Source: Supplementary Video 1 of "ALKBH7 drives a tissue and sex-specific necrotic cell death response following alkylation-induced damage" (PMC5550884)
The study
The authors ask what part the mitochondrial protein ALKBH7 plays in cell death after damage by alkylating agents such as methylmethane sulfonate (MMS). They use human 293T embryonic kidney cells, mouse embryonic fibroblasts, isolated mouse neurons and whole mice, with and without ALKBH7.

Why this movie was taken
It belongs to a set of six live-cell movies of 293T lines. This one shows control cells after a mock treatment: 1 hour in serum-free medium, with no MMS. The other movies show control or ALKBH7-targeted cells given MMS. It is a single field with a green signal over a transmitted-light-type grey image; the paper does not say what the green reports. Cells were in a 96-well plate on an automated microscope (Cellomics Array Scan). The methods give one image every 20 min; there are 80 frames. No clock or scale bar is visible in the frames supplied, and the exact start time after treatment is not stated. The file was matched to Video 1 by its caption and file order.

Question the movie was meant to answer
How do the shape, number, attachment and integrity of control 293T cells change, if at all, over time after mock treatment?

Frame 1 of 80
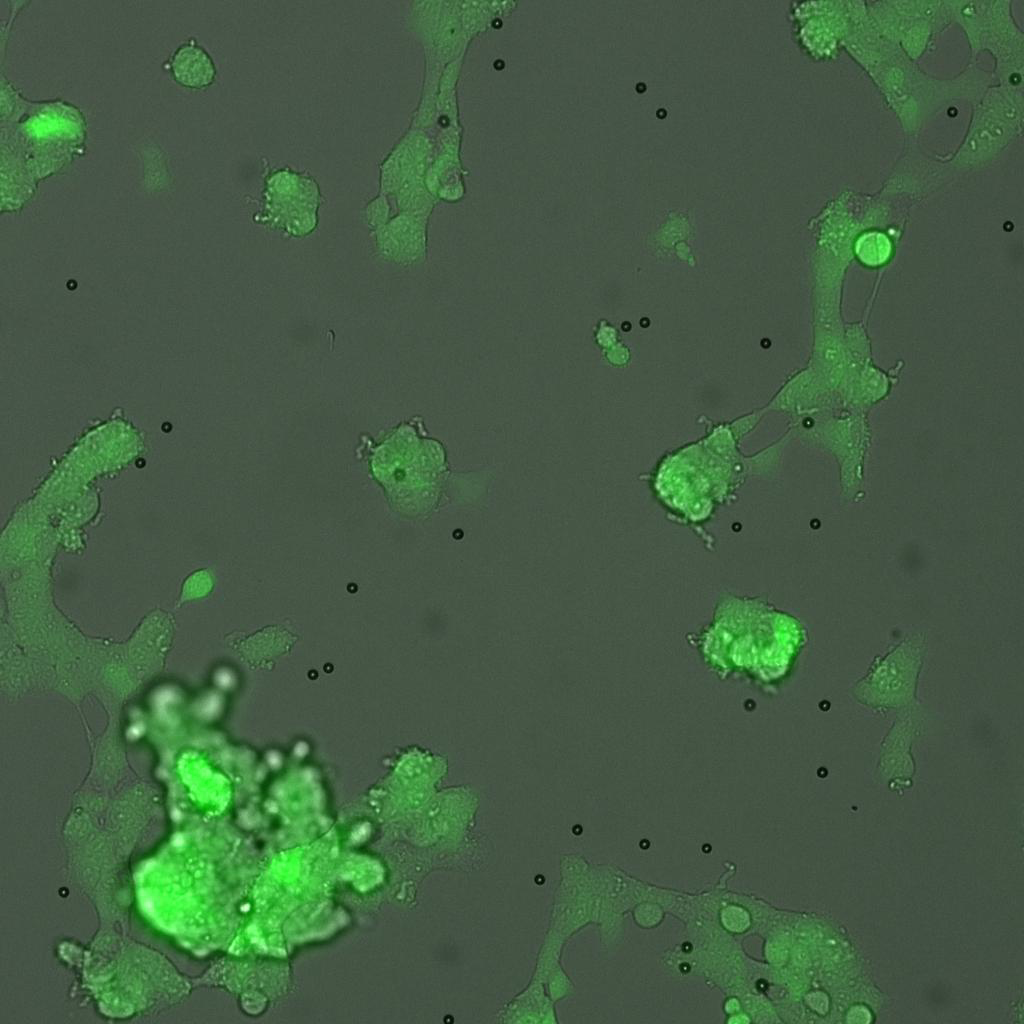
Human 293T kidney cells grow as loosely adherent epithelial-like sheets: integrins anchor them to the plastic, actomyosin shapes their edges, and cell-cell contacts hold them in islands. In other work, MMS damage to DNA bases triggers repair and strong PARP activation, which drains NAD and ATP. ALKBH7, a mitochondrial protein, is required for the programmed necrosis that alkylating agents cause in human cells (reviewed in PMC7442491). These cells have normal ALKBH7 and have had only an hour without serum, so they show how the line behaves without alkylation damage.

Most cells are attached and apparently intact. Many lie flat in connected strands and islands, and a diffuse fluorescent signal fills their bodies; if the unnamed reporter is soluble, this retention means their membranes are sealed. Several small groups are compact, with knobbly, ruffled or blebbed margins, perhaps because they are still re-spreading after handling or serum withdrawal. One large aggregate piles up above the focal plane, so its brightness probably owes much to thickness, and its rounded outer cells could be either loosely attached or dying. Several smooth round cells sit on the right strand and the lower sheet; these may be mitotic or only loosely held. The faint line across the brightest one continues the edge of a thin process that meets its rim, so it is not evidence of a chromosome plate. Ample bare substrate leaves room for spreading and growth.

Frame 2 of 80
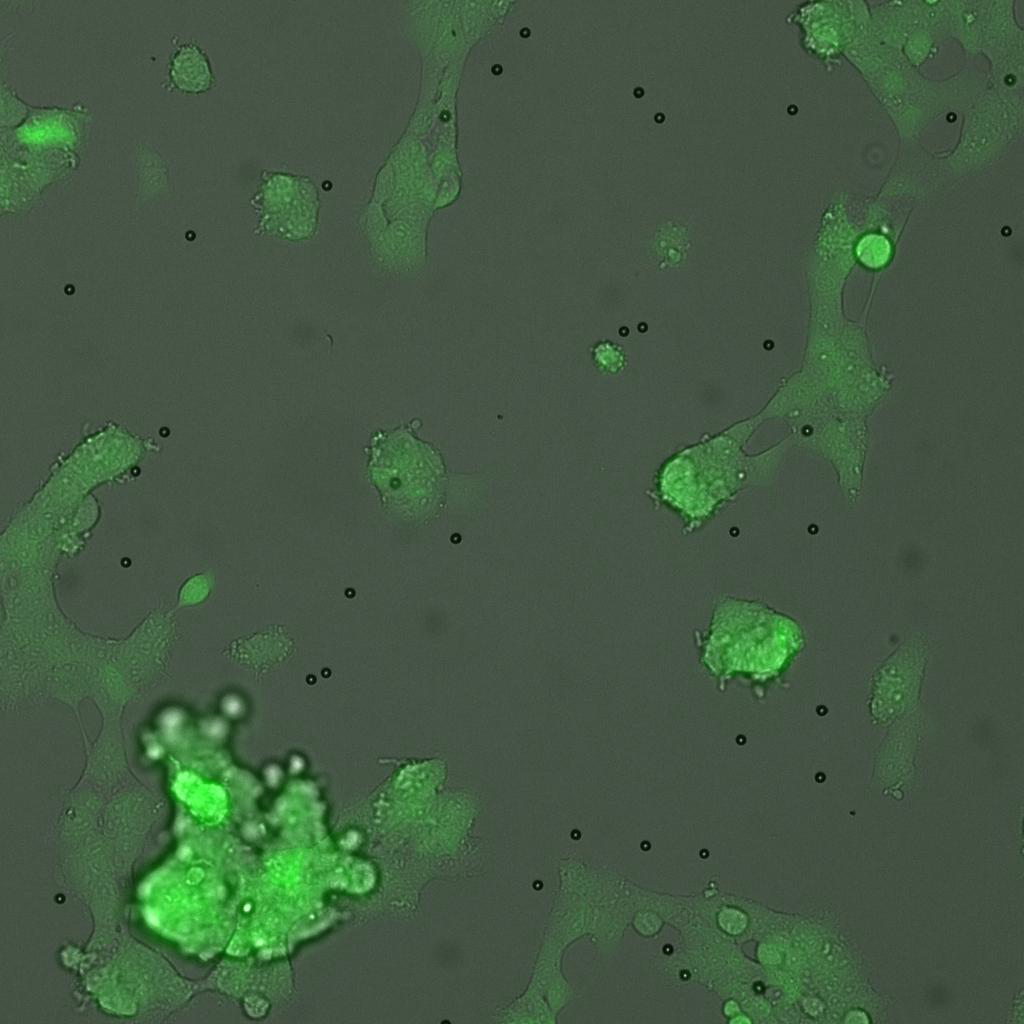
The cells are settling and tightening their contacts, the opposite of a population losing attachment. Several knobbly groups have drawn in their ruffles and blebs within about 20 minutes, and cells inside them now merge into smoother mounds with less distinct boundaries. Along the strand beside the round cell, a bulging neighbour has flattened into the sheet. This supports the earlier idea of recovery after handling: probably actomyosin tension at the margins relaxes while new integrin and cadherin adhesions pull the cells flat and together. The fluorescence drops by roughly a sixth to a third in thin sheets and thick aggregate alike, so the dimming says little about cell thickness; bleaching or illumination is the likelier cause.

Not every cell spreads: one small two-lobed body has gathered into a single compact, rough-surfaced one, its fate unclear. The bright round cell stays round and undivided beside its neighbour's thin process, so loose attachment and mitotic rounding both remain open. The large aggregate persists, slightly drawn in at its lower edge.

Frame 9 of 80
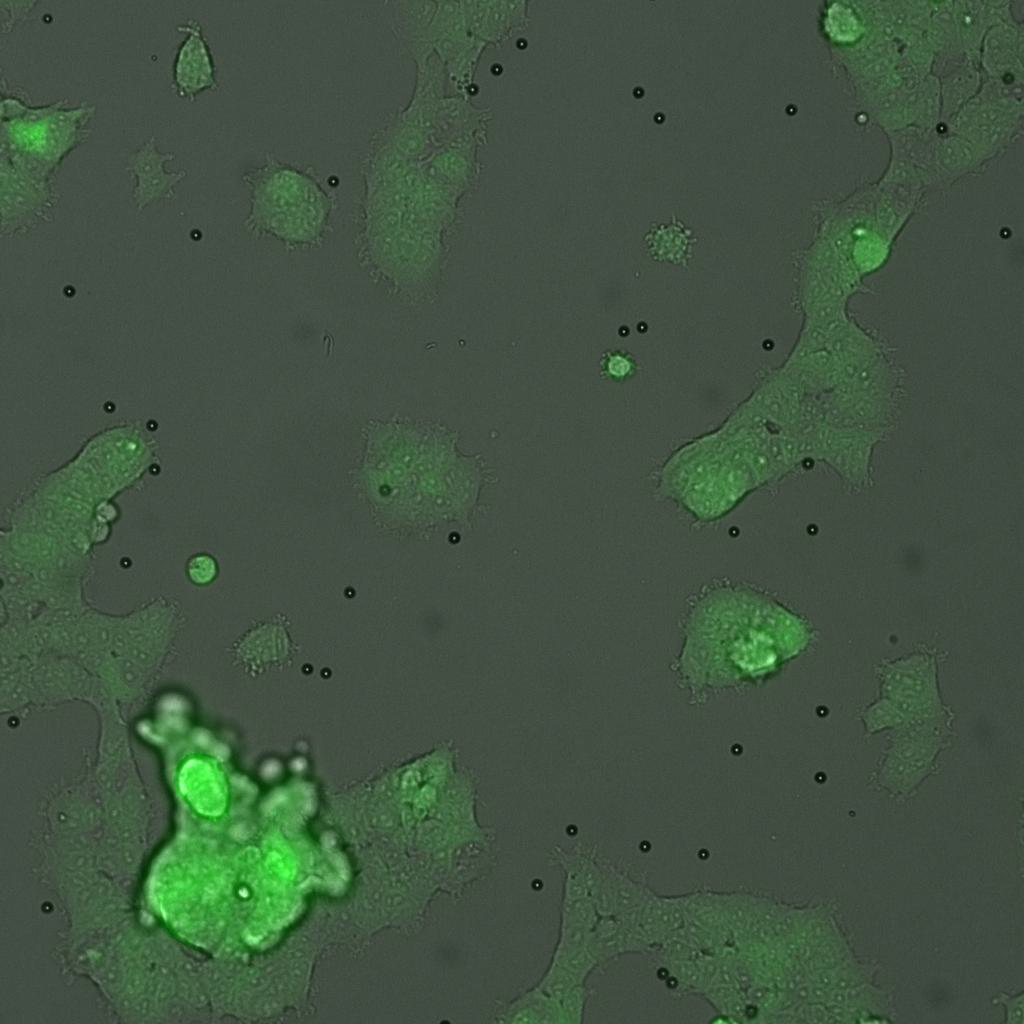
The cells keep flattening into more continuous sheets over about 2 h 20 min, and some are already dividing. On the lower sheet, two round cells become lobed and then paired within about an hour, and both pairs sink into the sheet soon after: cytokinesis followed by re-adhesion. At the left sheet's edge, a smooth round cell blebs and, in the last 20-minute step, becomes two spheres, as expected of a cell leaving mitosis. The line is therefore cycling soon after the mock treatment.

Rac- and Arp2/3-driven actin assembly is probably pushing the margins outward while new adhesions hold them. Short, fine spikes, either filopodia or adhesive fibres, now fringe many edges. The strand's compact end has flattened into its neighbours, closing the gaps between them. The isolated bright island spreads at its base but keeps a thick clump on top. The large aggregate compacts and its lobes merge, as cohesion and cortical tension would produce.

The bright round cell on the strand partly settles without a visible division, so it may simply be re-spreading. The tethered spindle cell loses its link to the sheet and rounds up completely; it keeps its signal, so mitotic rounding or detachment remains possible.

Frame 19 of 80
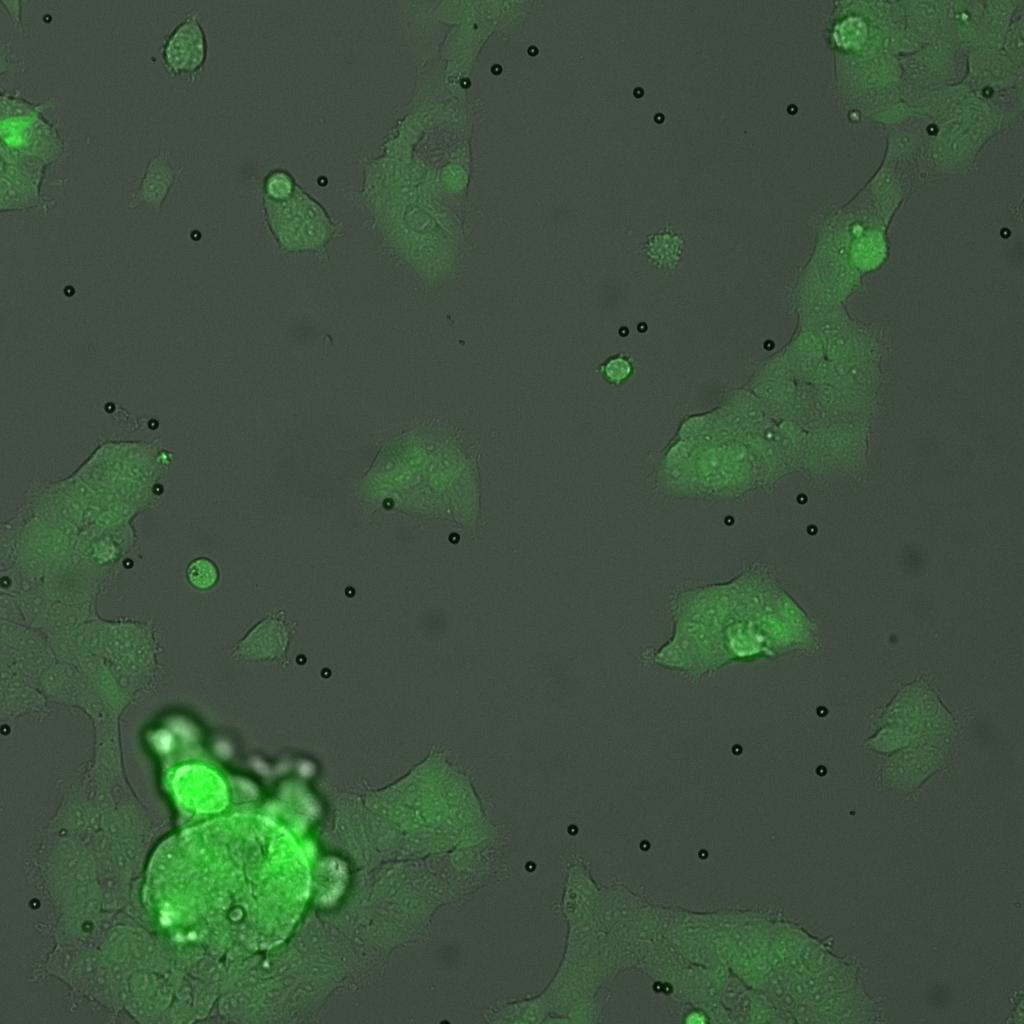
The control cells keep dividing while their islands reorganise as sheets over about 3 h 20 min. In the upper-middle island, one cell shows a bar across its middle, probably a metaphase plate; within 20 minutes this becomes two parallel bars, and 20 minutes later a cleft runs between them. A second cell there has just gone from one bar to two. This is the order expected of metaphase, anaphase and cytokinesis, so spindles segregate chromosomes here without obvious delay.

The two spheres at the left sheet's edge flatten back into the margin one after the other, as daughters re-adhere, leaving a separate small granular body that may be a loose or dying cell. In the small upper-left island, one cell rounds up at the margin as its neighbours narrow; mitotic rounding is plausible, but it has not divided.

Several islands shed much of their spiky fringe and become angular or dome-like, probably as cadherin contacts mature and actin gathers into tensioned margins. The thick patch beside the large aggregate flattens early, while the aggregate slowly rounds into a smoother spheroid, so cohesion there apparently exceeds adhesion to plastic. The isolated round cell stays round and undivided but keeps its signal, making mitosis unlikely. No wave of swelling or signal loss appears.

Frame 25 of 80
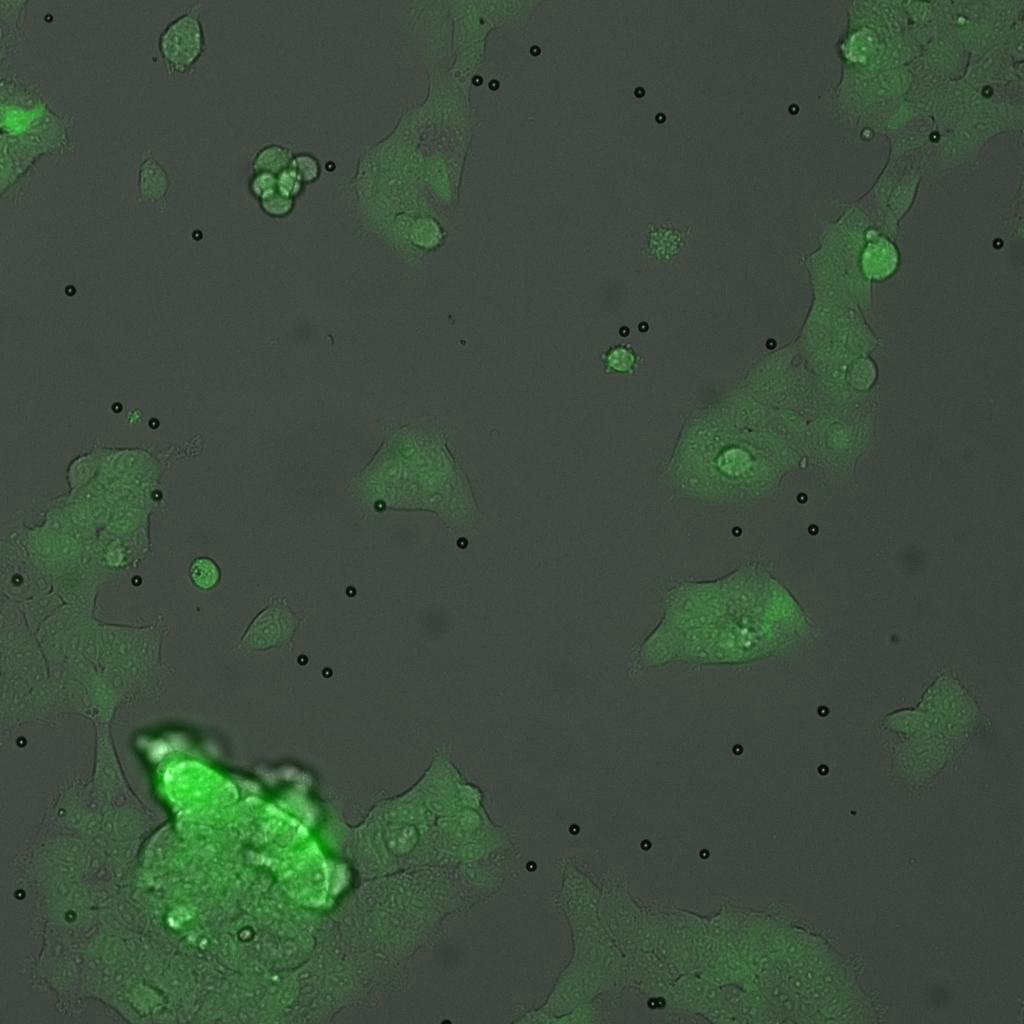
The control cells finish one clear division and then a whole island lets go of the plastic. In the small upper-left island, the round marginal cell splits within 20 to 40 minutes into two smaller spheres, so its rounding was mitotic. About an hour later, within a single 20-minute step, the rest of the group draws up into a cluster of smooth spheres. The larger ones match the size of that earlier mitotic cell, so whole cells are rounding up rather than one cell throwing out blebs. Shared loss of adhesion, or neighbours entering mitosis together, could explain this; early death is also possible. All keep their signal, so I see no rupture.

The large aggregate has begun to spread: its sharp lower border dissolves into a ragged apron continuous with the surrounding cells, while its upper part stays thick. My earlier claim that cohesion there outweighs adhesion now looks wrong; adhesion and actin-driven protrusion are probably winning gradually. The clump on the bright angular island also sinks further into its sheet.

Single rounded cells also appear within the right strand, at the tip of the upper-middle island and beside the aggregate. Mitotic rounding is plausible, but these have not yet divided.

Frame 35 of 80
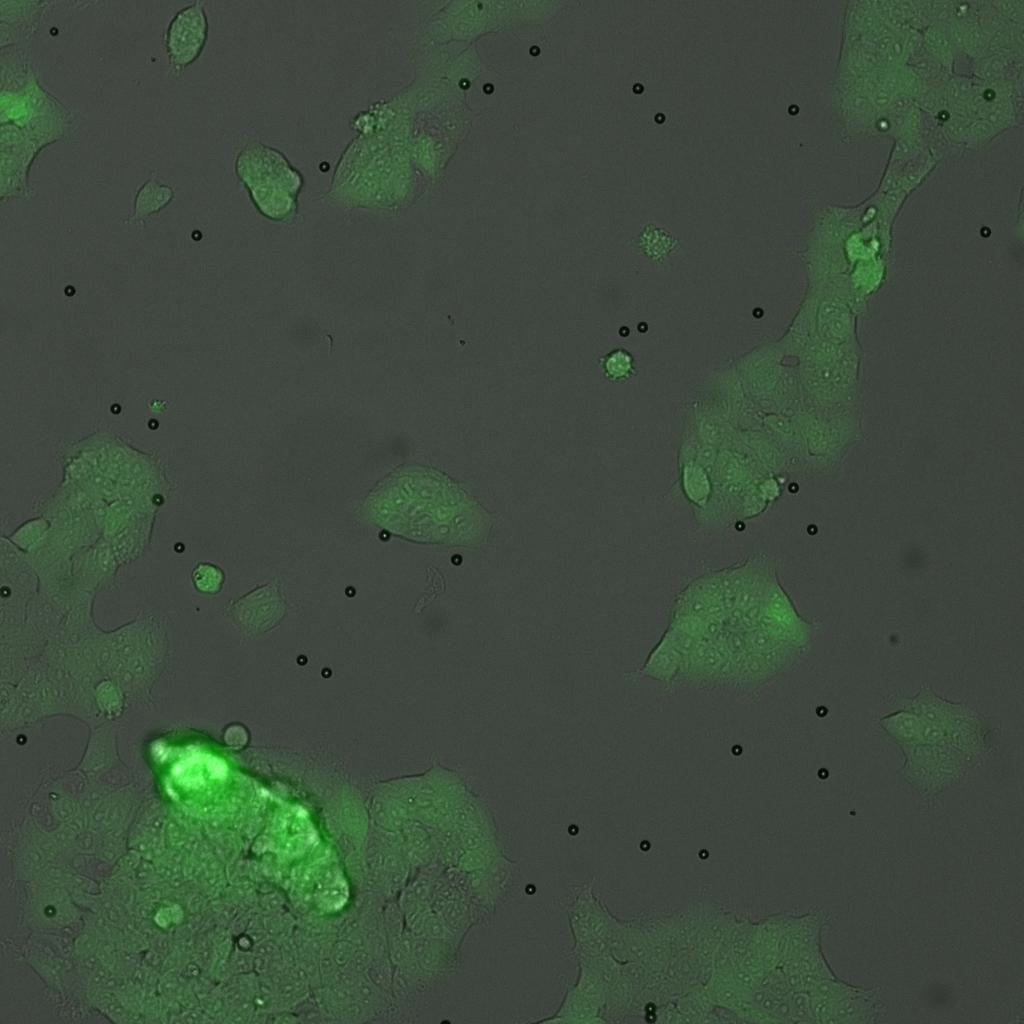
The control cells are dividing repeatedly as they spread. In the right strand alone, at least four rounded cells split within these 3 h 20 min: one in the broad lower part, which becomes two side-by-side spheres within about 40 minutes; one at the outer margin, which blebs as it splits; one nearby that shows a bar across its middle before it parts; and one at the lower margin. Most daughters flatten back within about an hour. This fits mitosis, cytokinesis and rebuilt adhesion.

The small upper-left cluster weakens the death reading. Its spheres persist for about 1 h 40 min, and at least one becomes knobbly and then breaks into smaller lobes, perhaps another division. The group then merges into a compact, smooth-edged body that keeps its signal, so these cells are re-joining; they have not yet re-spread.

The large aggregate keeps flattening: its lower part now joins the sheet, leaving a thick ridge along its upper border, where one round, loosely held cell emerges and stays.

The bright cell high in the right strand stays smooth for much of the interval, blebs vigorously, then resolves into two lobes in the last 40 minutes. Cytokinesis with blebbing is likely, though early apoptosis is not excluded.

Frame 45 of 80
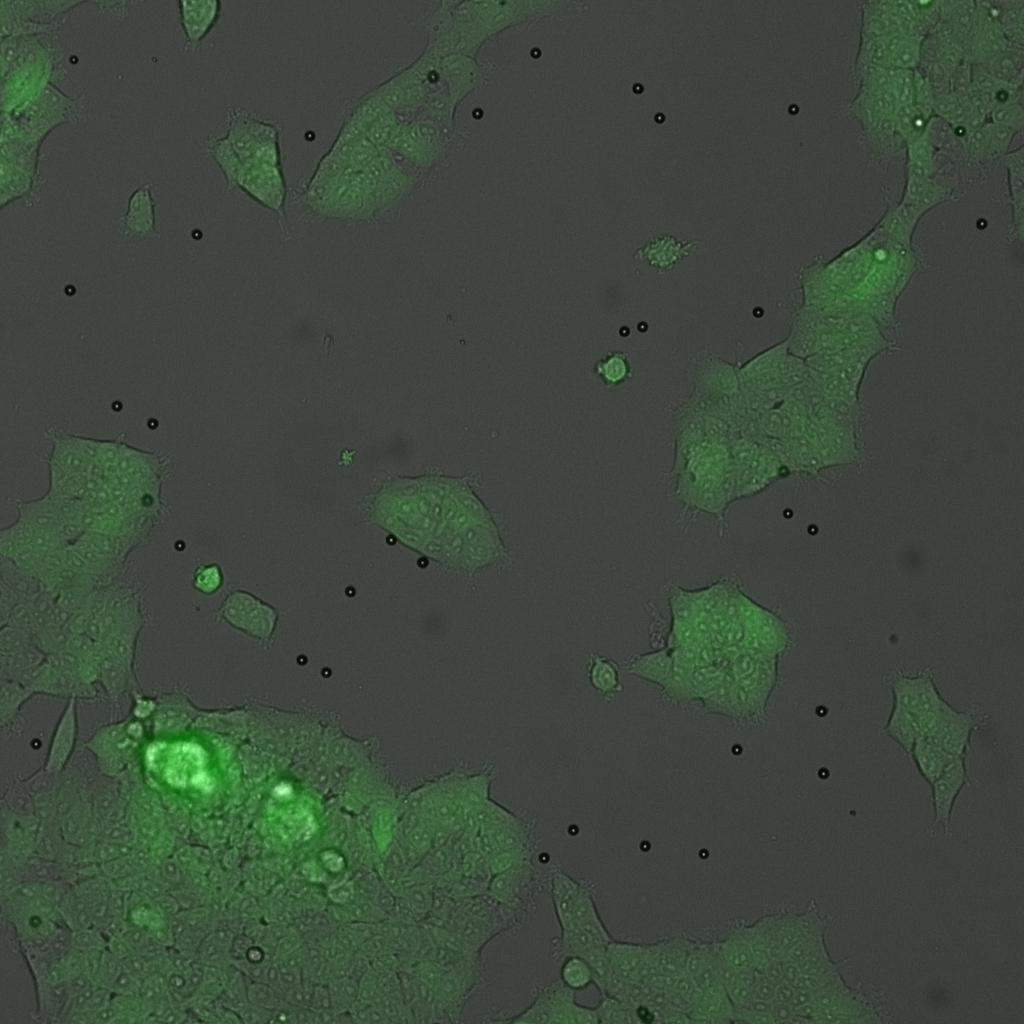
The control population is cycling and still spreading over these 3 h 20 min. The round cell on the aggregate's upper border, which I called loosely held, becomes two smaller spheres by about 1 h 20 min, and both sink into the sheet within the next hour or so: mitotic rounding, cytokinesis and re-adhesion. Cells at the bottom of the right strand and the lower edge of the left sheet follow the same sequence. At the aggregate's left end another cell rounds up for over an hour and then splits, and round cells at the ridge's lower end break into smaller ones, so cells leaving the heap are proliferating too.

The two lobes of the blebbing cell high in the right strand flatten within 40 minutes beside a small bright body that was already there, so apoptosis now looks unlikely and division likely. The small upper-left cluster re-spreads into an angular, spiky-edged island, showing that the group's rounding was reversible.

The aggregate's ridge splits into two shrinking mounds as an apron advances beyond it, probably because integrin adhesion and actin protrusion draw stacked cells onto the substrate. One small cell separates from the right-hand angular island, and the isolated round cell near the left sheet still fails to spread, but both keep their signal.

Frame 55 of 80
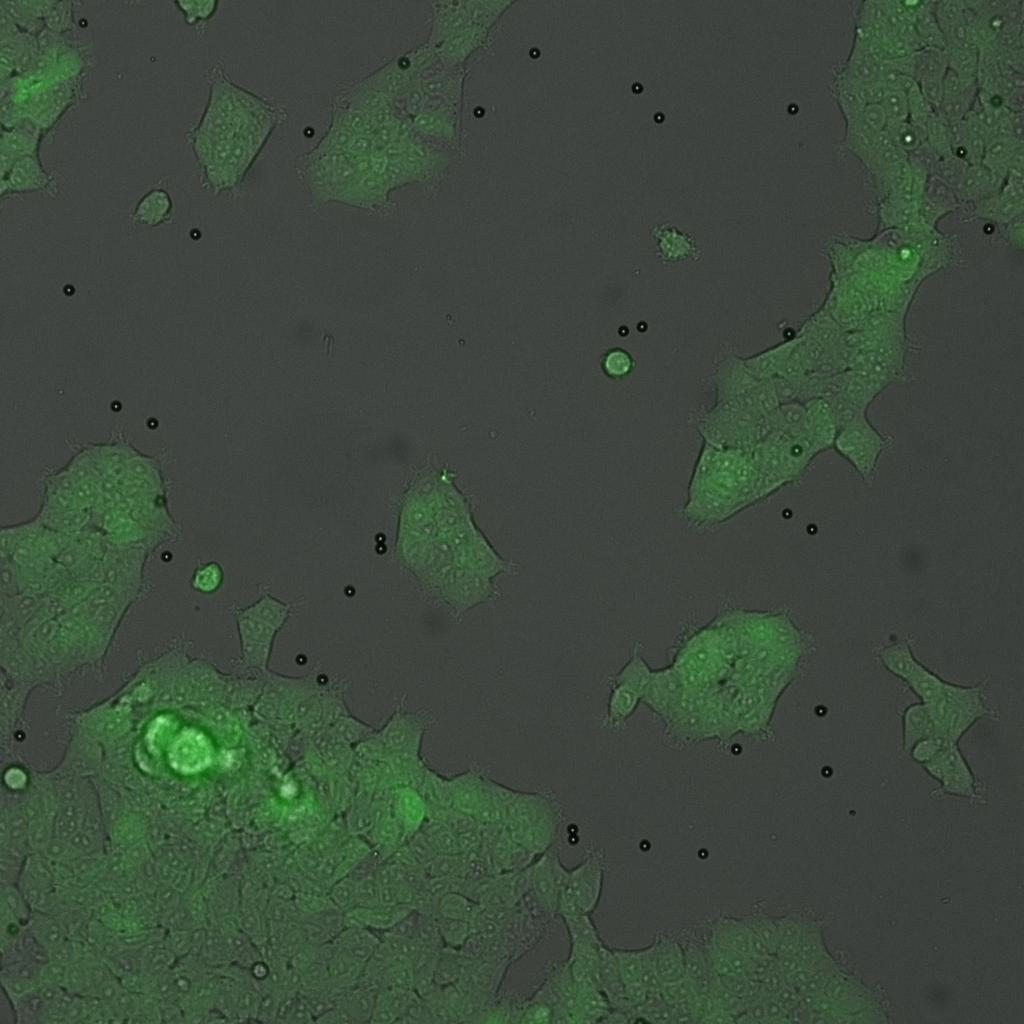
The control population keeps dividing, and separate islands are joining up. Between the left sheet and the large colony, the spindle cell retracts into a smooth sphere within 40 minutes and becomes two spheres by about 1 h 40 min, as expected of mitotic rounding and cytokinesis. One round body remains there; I cannot tell whether the other daughter flattened or left. A round cell at the bottom sheet and one in the far-right island also split, and their daughters flatten back, so adhesion is rebuilt after mitosis.

The small cell that had left the right-hand angular island rejoins it, so that separation was temporary. Another lone cell crawls into contact with the large colony, which also links to the bottom sheet, probably through actin protrusion and new cadherin contacts.

The colony's smaller mound nearly sinks flat; the larger persists as rounded lobes. The isolated round cell near the left sheet still does not spread, and a small spiky cell beside the right strand becomes a smooth sphere: mitosis or loosening are possible.

